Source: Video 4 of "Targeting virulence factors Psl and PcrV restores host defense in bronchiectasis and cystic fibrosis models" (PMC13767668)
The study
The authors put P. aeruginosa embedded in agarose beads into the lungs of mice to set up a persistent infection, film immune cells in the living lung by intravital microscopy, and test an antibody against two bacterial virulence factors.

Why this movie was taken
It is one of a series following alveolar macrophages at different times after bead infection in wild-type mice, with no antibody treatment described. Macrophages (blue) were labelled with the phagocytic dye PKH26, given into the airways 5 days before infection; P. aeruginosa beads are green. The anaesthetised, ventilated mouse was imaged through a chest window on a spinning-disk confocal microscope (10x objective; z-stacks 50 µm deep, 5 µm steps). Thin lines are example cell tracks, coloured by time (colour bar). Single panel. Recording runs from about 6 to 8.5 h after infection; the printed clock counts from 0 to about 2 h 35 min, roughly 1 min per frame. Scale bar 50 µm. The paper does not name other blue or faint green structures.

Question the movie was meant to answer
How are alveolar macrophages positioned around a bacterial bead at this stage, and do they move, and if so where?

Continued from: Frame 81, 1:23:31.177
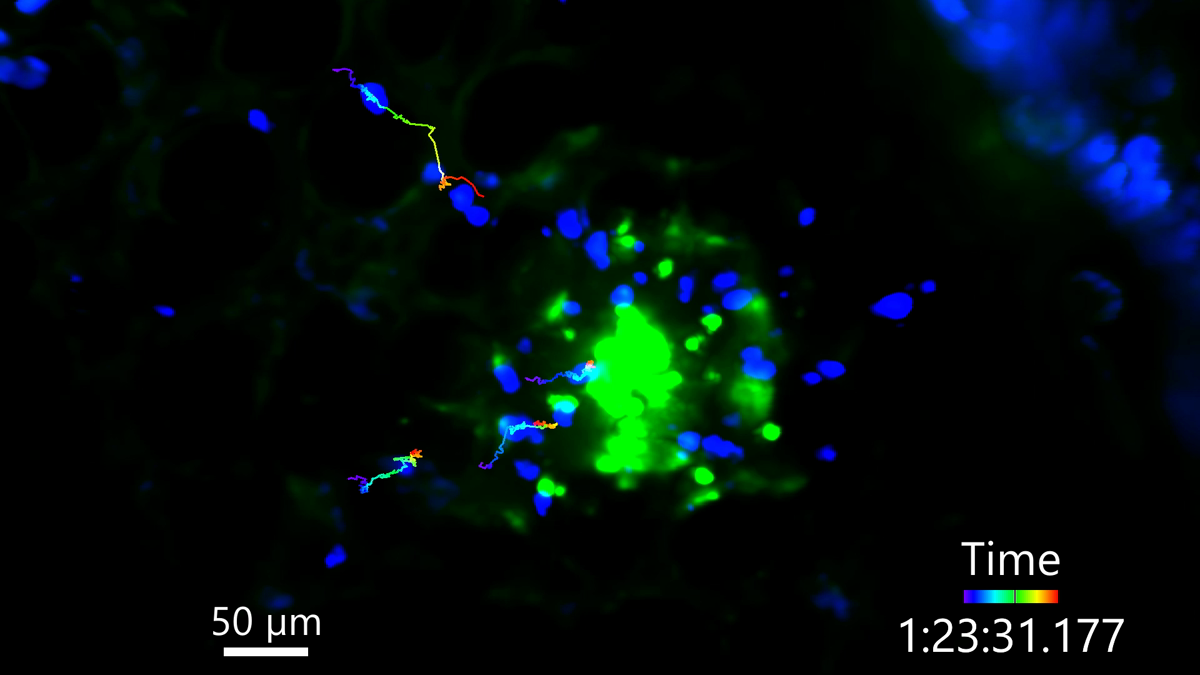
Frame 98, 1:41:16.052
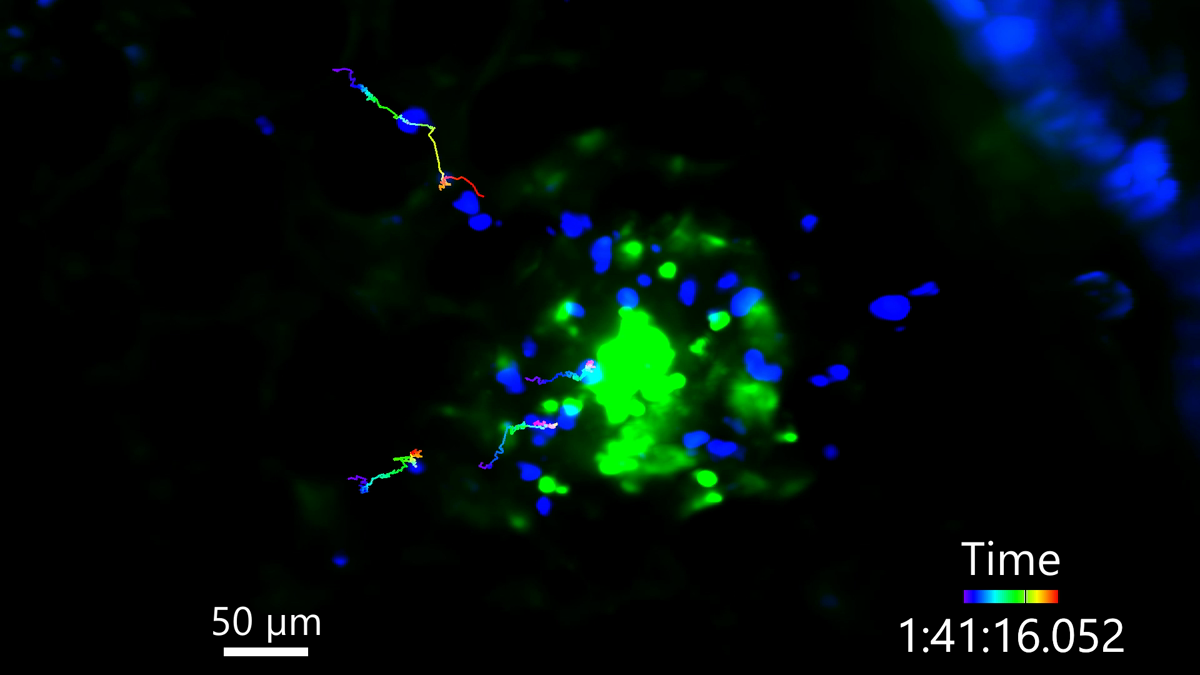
The upper outlying tracked macrophage resumes crawling toward the bead and makes the longest advance so far, about 26 µm in 18 minutes or roughly 1.5 µm per minute, while the paired cells ahead shift only about 3 µm. It stretches along its path, becomes irregular and two-lobed, then rounds up farther along, as expected when a crawling cell protrudes and then draws in its rear. Attraction to bacteria or inflamed tissue is plausible, though it could simply be following an alveolar surface.

The second tracked cell also crawls again: its rear draws in by about 15 µm, its body gains roughly 10 µm toward the core, and it reaches the macrophage ahead by about 1:38. This fits its earlier broadening as a protrusion. The tracked cell nearest the core rounds up and stays against it, while the labelled body it met there fades almost completely. The lower outlying tracked cell settles near the end of its path.

The merged bacterial clump beside these cells separates into two again, so its merging was probably overlap. The core's lower part becomes more diffuse and an outer clump shrinks late, but outlying macrophages also fade after about 1:35, so changing depth is as likely as bacterial loss.

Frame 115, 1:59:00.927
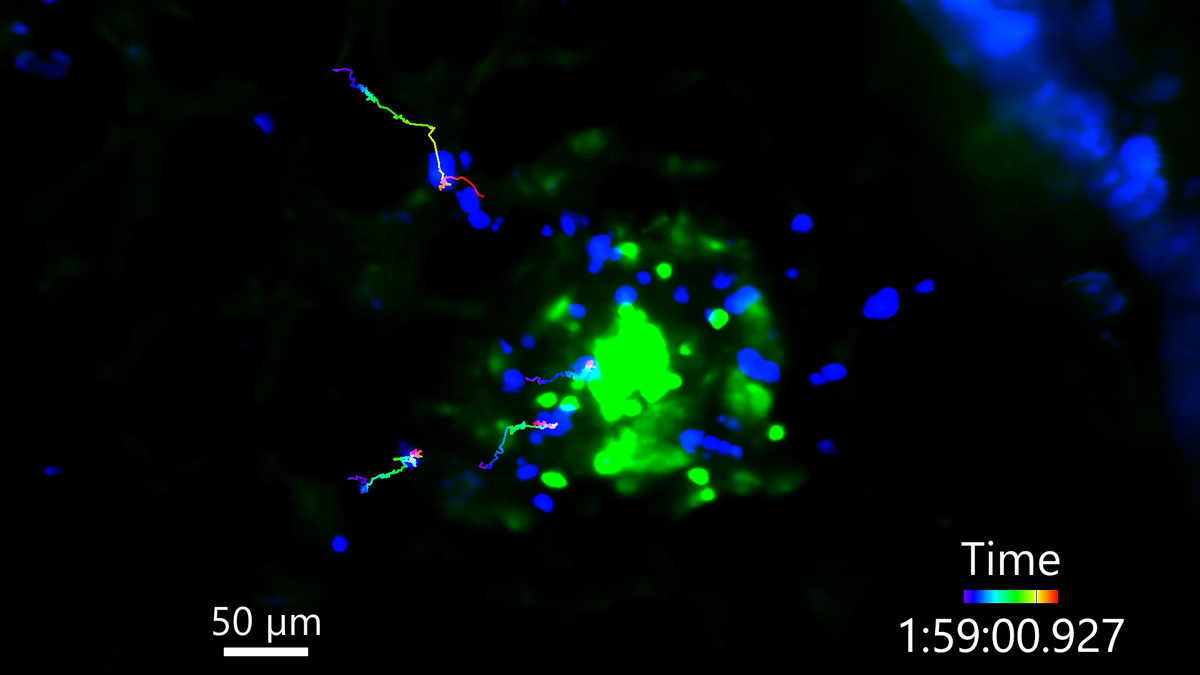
The upper outlying tracked macrophage keeps crawling toward the bead and speeds up, covering about 35 µm while the paired cells ahead shift only 1–2 µm. It stretches and gains about 11 µm by 1:47, rounds up and stalls for some five minutes, then turns and elongates, advancing about 20 µm in the last six minutes, over 3 µm per minute. This stop-and-start motion fits repeated actin-driven protrusion followed by rear retraction. The sharp turn could mean following an alveolar wall, resampling a chemical gradient, or joining the paired macrophages, which it now almost touches. A small PKH26-positive body travels beside it, perhaps another cell or a fragment.

The tracked macrophage against the core stays put. The second tracked cell remains packed against the macrophage ahead of it, the two forming one PKH26-positive mass whose edge overlaps a bacterial clump; the clump keeps its brightness, so contact is plausible and uptake unproven. The lower outlying tracked cell also holds its new position. At the bead's upper edge, PKH26 signal now bridges a macrophage and another clump, again without proof of uptake. A shrunken outer clump brightens again within minutes, favouring changing depth over killing, and the core persists.

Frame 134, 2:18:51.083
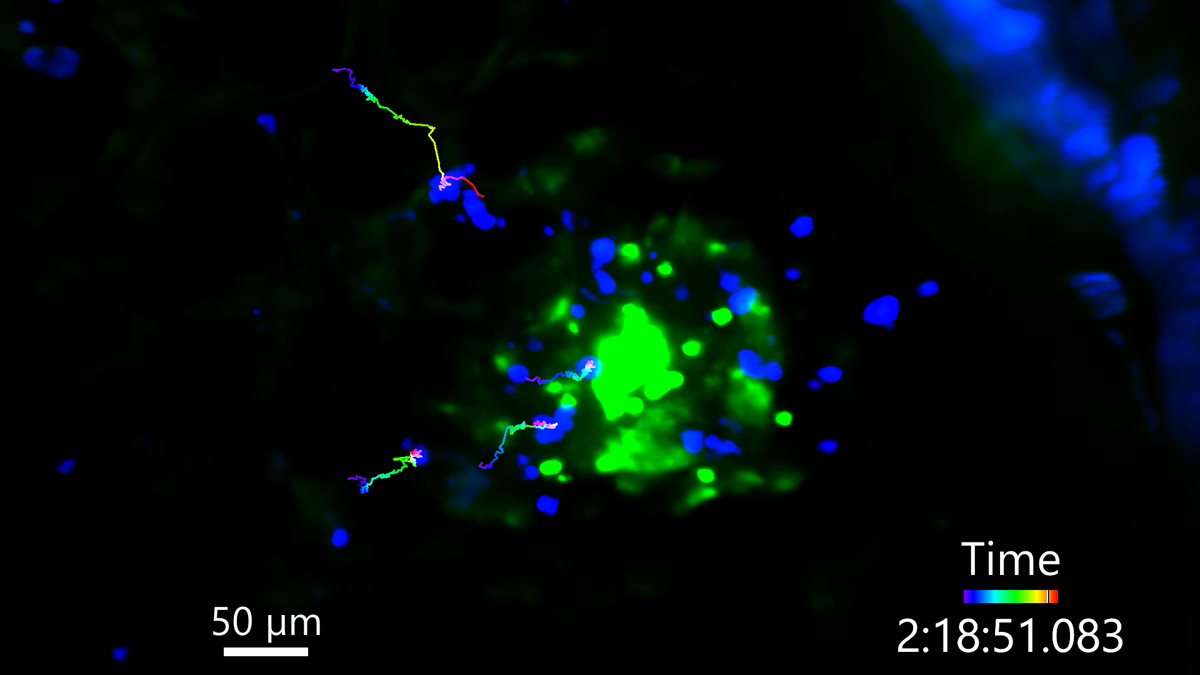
An alveolar macrophage leaves the bacterial core, so contact with the bacteria does not hold every cell. This untracked macrophage sits rounded against the core's upper tip until about 2:09, then pushes out a faint extension sideways, stretches into a dumbbell by about 2:13 to 2:15, and finally thins and withdraws its rear lobe. It ends about 15 µm away against the macrophage above it, trailing thin labelled strands, while its neighbours shift only a few micrometres. Protrusion followed by rear retraction is what crawling should look like; the cell could be exploring the bead surface or responding to its neighbour, and whether it carries bacteria is unknown.

The upper outlying tracked macrophage gains about 10 µm more, mostly in the first six minutes, then stalls against the paired cells with an irregular outline. Contact may have slowed it, though it has paused before. The tracked macrophage at the core holds its place, and the second tracked cell stays packed against its neighbour, so departure is individual.

At the bead's upper edge, the PKH26 bridge to a bacterial clump disappears while the clump remains, giving no sign of uptake there. The core persists.

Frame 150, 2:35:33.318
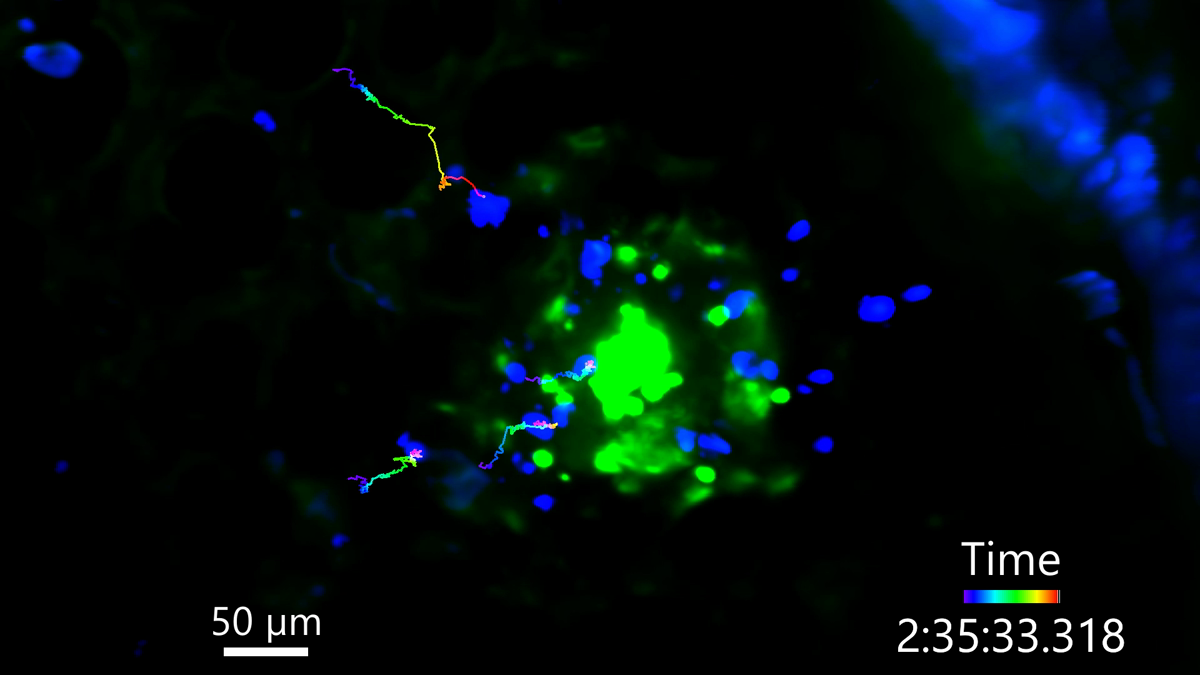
Alveolar macrophages draw together in small clusters near the bead. The upper outlying tracked macrophage stays stalled until about 2:30, then advances roughly 22–25 µm in the last few minutes, its fastest run so far, and ends as one irregular PKH26-positive mass with the cells ahead; a small labelled body is left near its old position. So contact did not hold it for long. At the bead's upper edge, the macrophage that left the core and its neighbour join as a lobed chain, come apart again at about 2:27, and form one compact mass only in the last two minutes. Joining and parting favour close packing over fusion; local chemoattractants or signals between cells could drive it, but neither is shown. The rear of the second tracked cell slides back about 6–8 µm, still touching the macrophage ahead.

A bacterial clump beside the core elongates at about 2:22, breaks into shifting streaks and is gone by about 2:30. No labelled macrophage touches it, so dispersal, killing, uptake by an unlabelled phagocyte and loss from the imaged depth all remain possible. The tracked macrophage at the core stays put and the core persists, its lower part fainter. Over 2.5 h, then, most macrophages hold position around the bacteria while a few crawl intermittently, mostly inward, without visibly clearing the core.

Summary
Alveolar macrophages are resident air-space phagocytes. About 6 h after infection, PKH26-labelled macrophages already surround and overlap the bacterial zone, whose dense core is probably sheltered by agarose. Most hold position, and a few crawl in individual bursts. The tracked cell nearest the core advances between 0:08 and 0:33, meets another labelled body at the core's edge by about 1:11, and stays there while that body fades. A second advances before 0:57 and again until about 1:38, when it packs against the macrophage ahead, then slips back slightly near the end. The lower outlying cell makes its main advance between 0:42 and 1:23. The upper outlying cell pauses for long periods, runs inward from 1:23 to 2:05, stalls, then runs again after 2:30 into a group of macrophages. An untracked macrophage leaves the core's upper tip after about 2:09 and packs against a neighbour. Intermittent actin-driven crawling, probably guided by bacterial or inflammatory cues, would explain this pattern, but the movie identifies no cue. Outlying cells repeatedly fade and return together, mostly because of changing imaged depth. The core persists to 2:35, although its lower part becomes fainter and more diffuse.

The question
The movie answers the question partly. It shows clearly that labelled macrophages are concentrated within and around the bacterial zone from 0:00 and remain so at 2:35. It also shows that some migrate: the four example tracks run inward, with net displacements of roughly 35–115 µm, of which about 7 µm is tissue drift. The frames at 0:21, 0:57, 1:41 and 2:35 show these advances; the lower outlying cell is dim from about 1:05 to 1:20 but can be followed. The selected tracks cannot show what fraction moves or prove chemotaxis. Most cells barely move, one crawls largely alongside the bead along an alveolar wall, and one leaves the core. The initial recruitment preceded recording, and uptake of bacteria is not resolved. The paper's companion recordings show labelled macrophages loosely scattered around a bead in the first 3 h and crowded onto one at 24 h, in keeping with continued gathering, though each shows a single, different bead.

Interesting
First, the upper outlying macrophage alternates long pauses with runs of several micrometres per minute and a sharp turn. Alveolar macrophages were long thought sessile, but intravital work shows them crawling between alveoli and chemotaxing to inhaled bacteria (PMC7905207). This one may follow alveolar walls while sensing a gradient. The motion is certain; the guidance is speculative. Labelling epithelium, comparing sterile beads and blocking formyl-peptide or chemokine receptors would test this.

Second, macrophages pack together: the second tracked cell with the one ahead from about 1:38, a pair at the bead's upper edge that joins, parts and becomes compact by 2:35, and a group along the upper track at 2:35. This could be signalling between cells or a shared attractant. I am fairly confident of close packing, but not of adhesion or fusion. Two-colour macrophage labelling at higher magnification would distinguish them, and would also show whether the labelled body at the core's edge was engulfed or simply hidden.

Third, one macrophage stays at the core for over an hour without visible clearance, while a clump untouched by labelled cells breaks up after 2:22 and is gone by 2:30. Agarose may block uptake, while unlabelled neutrophils may act elsewhere. Confidence is low because depth changes. Labelled agarose, Ly6G labelling, deeper stacks and an acid-sensitive bacterial reporter would help.

